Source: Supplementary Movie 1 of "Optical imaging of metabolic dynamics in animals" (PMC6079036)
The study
The authors give cells and animals heavy water (D2O). Deuterium that enzymes build into new macromolecules forms carbon–deuterium (C–D) bonds, which are imaged without dyes by stimulated Raman scattering (SRS) microscopy.

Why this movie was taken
It tests the method in a live mammal. A mouse that drank 25% D2O for 9 days was anaesthetised with isoflurane and kept warm, with one ear held gently between a cover slip and a glass slide. The field is the sebaceous glands under the ear skin. Single panel, one channel, shown in green: SRS at 2135 cm-1, the C–D frequency the authors assign mainly to newly made, deuterium-labelled lipids. Red blood cells can also give signal here by two-photon absorption, which does not depend on the Raman resonance. 50 frames, 512 by 512 pixels; the frame interval is not stated, and no clock or scale bar is visible in the two frames checked. Mouse strain is not stated for this movie.

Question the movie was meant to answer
Can C–D signal be recorded in the skin of an intact living mouse, where is signal found, and what, if anything, changes over time?

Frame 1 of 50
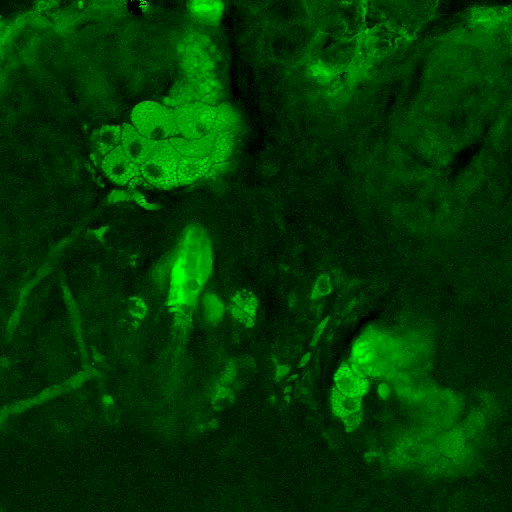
This is a sebaceous gland in living skin, an organ that makes oil by sacrificing its cells. In skin generally, progenitors at the gland's edge become sebocytes, fill with lipid toward the gland's middle and finally burst to release sebum (PMC12034822). During nine days of drinking D2O, deuterium enters body water, and lipogenic enzymes build it into new fatty acids, partly through NADPH. C–D signal therefore records lipid made over days, and the movie tests whether it can be read in an intact animal.

The sebocytes already carry a strong label. In the upper gland, large, tightly packed cells are crowded with fine droplets around dark nuclei, which fits signal stored mainly in lipid; in the paper's resonance-off recording of this field, that signal all but vanishes. A granular column extends from them, probably toward the duct. A second gland includes a few sharply resolved sebocytes beside a blurred mass, likely cells outside the focal plane.

Thin branching tubes between the glands look like capillaries and persist off resonance, so their signal is probably two-photon absorption by red blood cells. The elongated body with a jagged end loses about nine tenths of its signal off resonance, so it is lipid-rich tissue, possibly part of a hair follicle, and not blood. The stripes below the upper gland could be blood cells moving during the scan, but one frame cannot establish flow or synthesis rate.

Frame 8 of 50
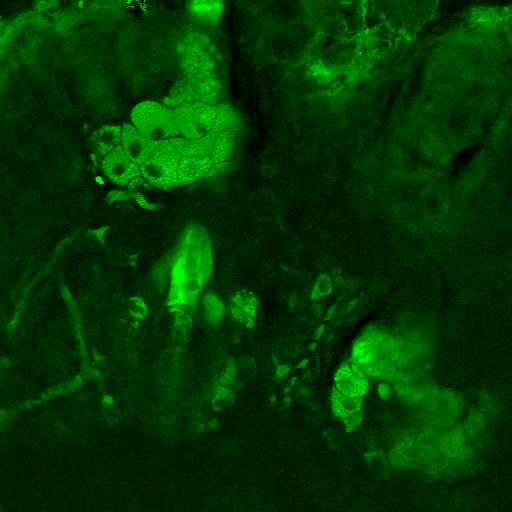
Blood is moving through the dermal capillaries while the sebaceous glands hold still. Beside the second gland, one narrow vessel carries separate elongated bodies, then a nearly continuous column, then short, widely spaced bodies. That is how red cells look when they pass in single file with varying spacing. The branching vessels on the other side also go from evenly filled to thinner and patchier, and the stripes under the upper gland rearrange, supporting flow there. This fast-changing signal is therefore probably two-photon absorption by red cells, not new lipid; the same vessels still show when the lasers are tuned off resonance. Direction and speed cannot be read, because cells are replaced between frames.

The sebocytes keep the same borders, nuclei and droplet texture, as expected for a lipid store built over days, and their stability argues against tissue drift.

A small body at the upper gland's edge lights up in place. Faint crescents already lie there in the first frames, and over about three frames they brighten and merge into one compact spot brighter than the sebocytes around it. This is a change in something already sitting there, probably a stalled blood cell, and not a cell arriving with the flow.

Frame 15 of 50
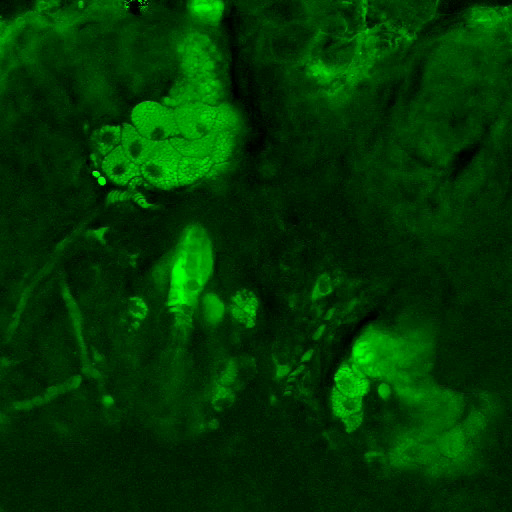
Red cells are filling the capillaries unevenly, and each branch varies on its own. The long outer vessel loses most of its signal, regains it, fades and refills, while its neighbour stays mostly filled. In the lower branch, a cell column now ends short of the junction, probably leaving a plasma gap. When refilled, the outer vessel can be traced toward the striped segment under the upper gland, suggesting that the two connect. Those stripes keep rearranging, probably because cells move while the laser scans line by line.

Such intermittent filling is usual in capillaries, where cells divide unequally at branches; in mouse cortex this partitioning is a main source of uneven red-cell content (PMC6750893). Here, changes in local resistance or pressure from the mounting could contribute.

The small body at the gland's edge stays put, and from about frame 12 a second lights up beside it. Both are equally bright in the paper's resonance-off recording, so they are not C–D lipid. They probably are blood cells that stopped in a small vessel along the gland and were altered there; the laser itself may be responsible, but the movie does not show the cause.

The sebocytes' labelled droplets show no clear change, so no new synthesis is resolved over this interval.

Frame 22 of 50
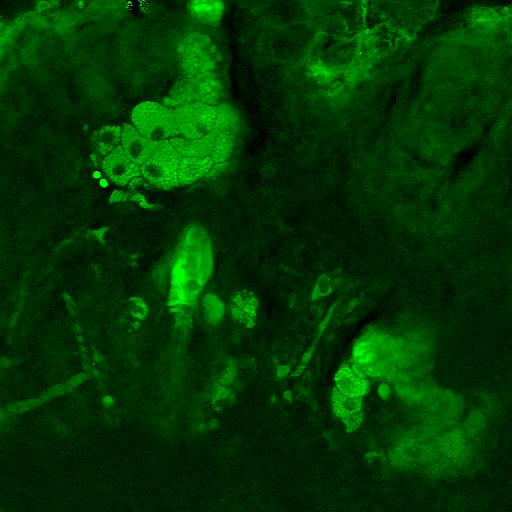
Red cells keep being redistributed among the capillaries, and the emptying moves from branch to branch. The inner vessel, mostly filled before, loses its column completely at frame 19, refills with a thin one, and now carries a row of separate cells. The lower branch stays filled during that gap, so its cells need not all pass through the inner vessel; another limb at the junction probably supplies or drains it, though slow transit could also keep it full.

A faint tract now joins the outer vessel to the striped segment under the gland, clearest at frames 20 and 21, which strengthens their connection. The outer vessel fades only at the end, and the tract fades with it while the segment stays bright. The segment's own cells are packed more densely in focus, so it can stay bright while few cells pass onward, or it may have another outlet.

Beside the second gland, single cells give way to a column, a near-empty stretch, then a column again. Each vessel recovers, which argues against lasting blockage.

The two bodies at the upper gland's edge round up and separate slightly but remain, as arrested cells would. The sebocytes' lipid label shows no clear change.

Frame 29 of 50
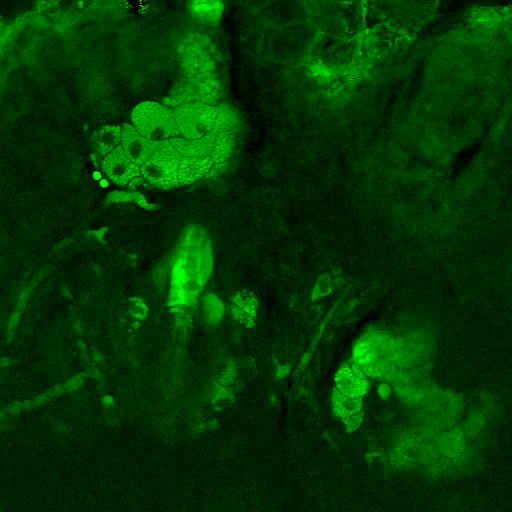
Red cells continue to reach the capillaries in bursts, and the link between the outer vessel and the striped segment under the upper gland holds. As the outer vessel refills, the faint tract joining the two shows again, then fades and reappears in the current frame. In the segment itself, stripes give way to separate bodies and then a nearly smooth column, probably as cell spacing and speed change relative to the scan.

The outer and inner vessels thin at different times. The inner vessel stays filled while the outer one gaps and then loses most of its far column at frame 28; one frame later the outer vessel is full again and the inner holds only a broken row of cells. Both are filled at frames 24 and 27, so they do not simply alternate; unequal division of cells at branches remains plausible. The lower branch stays largely filled. Beside the second gland, a column shrinks to isolated cells, returns, almost disappears at frame 28 and returns again, so flow still recovers there.

The two bodies at the gland's edge barely move, as expected of arrested cells. The sebocytes' label is unchanged, consistent with a slowly renewed lipid store.

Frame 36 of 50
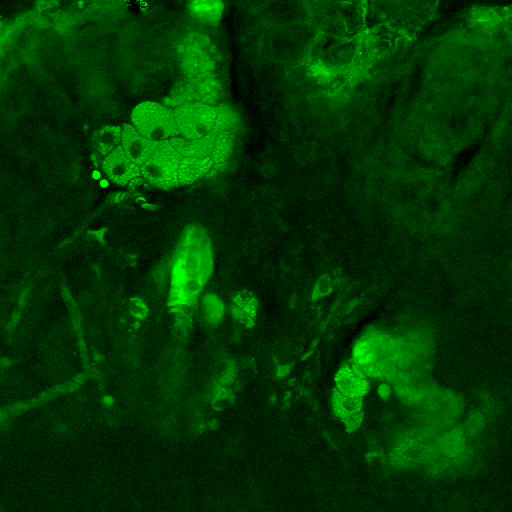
Red cells keep arriving in separate trains, and the emptying remains local. At frame 33 the inner vessel is nearly empty while the outer one carries a long column; two frames later the outer vessel is nearly empty while the inner is filled. Both carry cells before and between these gaps, and they never become sparse together here. A fall in supply common to both would empty them at once, so unequal division of cells at branches, or changing resistance within each vessel, is the better guess. The lower branch retains cells throughout.

The tract joining the outer vessel to the segment under the upper gland is now clear, strengthening their connection. A gap farther along the outer vessel and dark breaks in the segment suggest plasma between groups of cells.

Beside the second gland, the column nearly disappears, returns, breaks into separate bodies reaching farther along the vessel, then thins again, so perfusion there remains intermittent.

The two bodies at the gland's edge and the sebocytes' droplets hold their places. The lipid store shows no resolvable turnover while blood is repeatedly replaced.

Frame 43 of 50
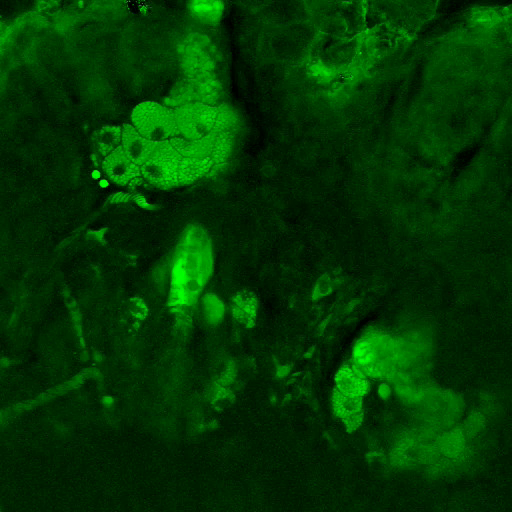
Red-cell supply keeps rising and falling vessel by vessel. The outer vessel fills into a long, continuous tract from the segment under the upper gland while a dense column forms beside the second gland. At frame 42 that column abruptly gives way to short, separate bodies and the inner vessel breaks into a patchy row, yet the outer vessel is still full. One frame later, the outer vessel's far part is nearly empty while the inner carries more cells and bodies return beside the second gland. The second and inner vessels do thin in the same frame, but the outer one follows only as they recover, so a shared upstream drop is not established. The lower branch stays filled, and the striped segment stays bright, so perfusion has not stopped.

Angular cells beside the vessels, one with a dark nucleus, keep their places as blood passes. They are probably resident dermal cells. Their signal is nearly as strong in the paper's resonance-off recording, so it is mostly not C–D label; an absorbing pigment, such as melanin in a melanocyte or pigment taken up by a macrophage, is a guess that fits better.

The sebocytes' lipid label is unchanged.

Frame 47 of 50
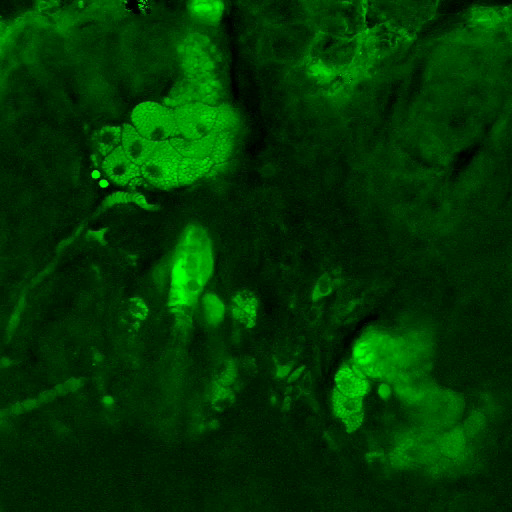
Red cells in the inner capillary slow until single cells can be followed, then clear from it. At frame 45 a long body sits above a faint, round, disk-like cell. At frame 46 what looks like the same pair lies a little under one cell diameter nearer the junction, and by the current frame the vessel is empty. Cells therefore probably run through the inner vessel toward the lower branch, in this stretch far more slowly than usual; a similar new pair could mimic this, since only one step is captured.

Meanwhile the outer vessel refills and stays continuous with the segment under the upper gland. These opposite changes argue against one upstream drop; plasma skimming at a branch, or a local rise in the inner vessel's resistance, could explain them. In the outer vessel, cells at first lie far along with a gap near the gland that then fills, as if trains were moving away from the gland, but those cells cannot be matched between frames.

Once the inner vessel is empty, the lower branch's column breaks into beads and ends short of the junction, as expected if the inner vessel feeds it. Beside the second gland, longer columns form and again give way to short bodies.

The sebocytes' lipid label and the two bodies at the gland's edge remain unchanged.

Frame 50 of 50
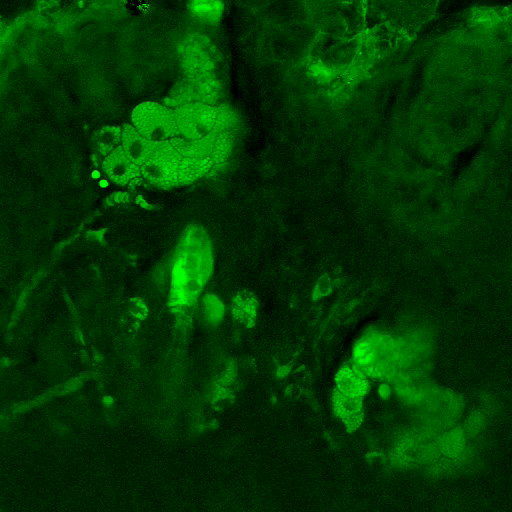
Red cells return to the inner capillary, and its link to the lower branch looks stronger. Two separated trains appear in the empty vessel, a column then reaches the junction, and by the last frame it has thinned and broken up. As it refills, the lower branch's column turns from beads into a smooth tract reaching the junction. That pairing fits the inner vessel supplying the lower branch, in line with the slow cells that seemed to move toward the junction just before.

The outer vessel gaps midway while the inner is full, then partly refills as the striped segment splits into separate cells, so division between branches remains uneven. Beside the second gland, a column forms as the inner vessel refills, then disperses; this may be chance, since that vessel mostly varies on its own.

The sebocytes' droplets and the two bodies at the gland's edge are unchanged. The movie thus separates stable C–D-labelled lipid, which disappears in the resonance-off recording, from rapidly renewed blood signal, which does not. The two bodies belong with the blood signal even though they stay still, so stillness alone does not identify lipid. Lipid turnover is too slow to resolve here, but that does not mean synthesis has stopped.

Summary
Sebaceous glands turn progenitors into lipid-filled sebocytes, which generally burst to release sebum (PMC12034822). Over nine days of drinking D2O, lipogenic enzymes could build deuterium into this lipid, while nearby capillaries supply the tissue. The frame interval is unknown, so times are frame numbers.

From frame 1 to 50, droplet-packed sebocytes keep their borders, dark nuclei and strong signal, changing by only a few per cent, with no resolved synthesis, loss or secretion. Around them, probable red cells are constantly replaced. By frame 8, one small body at the upper gland's edge has lit up in place, and by frame 15 a second. The inner vessel empties at frame 19 and recovers. The outer vessel thins at frame 28 and the inner at frame 29; at frame 33 the inner is nearly empty and at frame 35 the outer. Between frames 45 and 46, slow cells in the inner vessel seem to advance toward the lower branch; at frame 47 it is empty, and by frame 49 it has refilled. These vessels recover within this movie.

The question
The movie, read with its resonance-off control, answers this well. C–D signal can be recorded in intact living skin: frames 1, 15, 29, 43 and 50 resolve the same sebocytes and droplets. In the control recording of the same field, sebocytes, granular column, probable follicle and isolated droplet-filled cells lose about 90% or more of their signal, so theirs is mainly C–D. Capillaries, angular dermal cells and the two bodies at the gland's edge persist, so their signal is mostly not C–D. Most change over time is vascular (frames 1–50), most likely two-photon absorption by moving red cells; the other clear change is the two bodies lighting up. A mouse without D2O would still test for other signal at this frequency. Synthesis rate and absolute flow speed cannot be measured here.

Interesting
First, the capillaries fluctuate largely on their own. Outer and inner vessels often change oppositely (frames 28–29, 33–35, 43, 47), and across all frames no pair of the outer, inner and second-gland vessels clearly rises and falls together. Plasma skimming at branches may explain this, although local resistance, anaesthesia or mounting pressure could contribute. I am confident of intermittent filling, but less so of its cause. Fast line scans with labelled plasma would test this.

Second, the two bodies at the upper gland's edge brighten where faint crescents already lay (frames 5–8 and 12–15) and stay through frame 50. They are as bright off resonance, so they are not C–D lipid. In the resonance-off recording, which begins with both bodies present, red cells in the nearby striped segment change into similar bright bodies that stay, and the outer vessel beyond loses most of its cells. Arrested, altered red cells are therefore likely; laser damage is a plausible cause, clotting another. Lower laser power and platelet labels would distinguish them.

Third, lipid differs in place and perhaps age. A peripheral sebocyte is patchier than its packed neighbours. Compared with the paper's C–H lipid movie of this field, C–D signal is relatively weaker in the granular column than in the sebocytes, and in the second gland's blurred mass than in its sharp sebocytes. Older lipid moving toward the duct would explain this, but the two displays are not calibrated to each other. Depth stacks and calibrated C–D/C–H ratios over days of D2O would help.

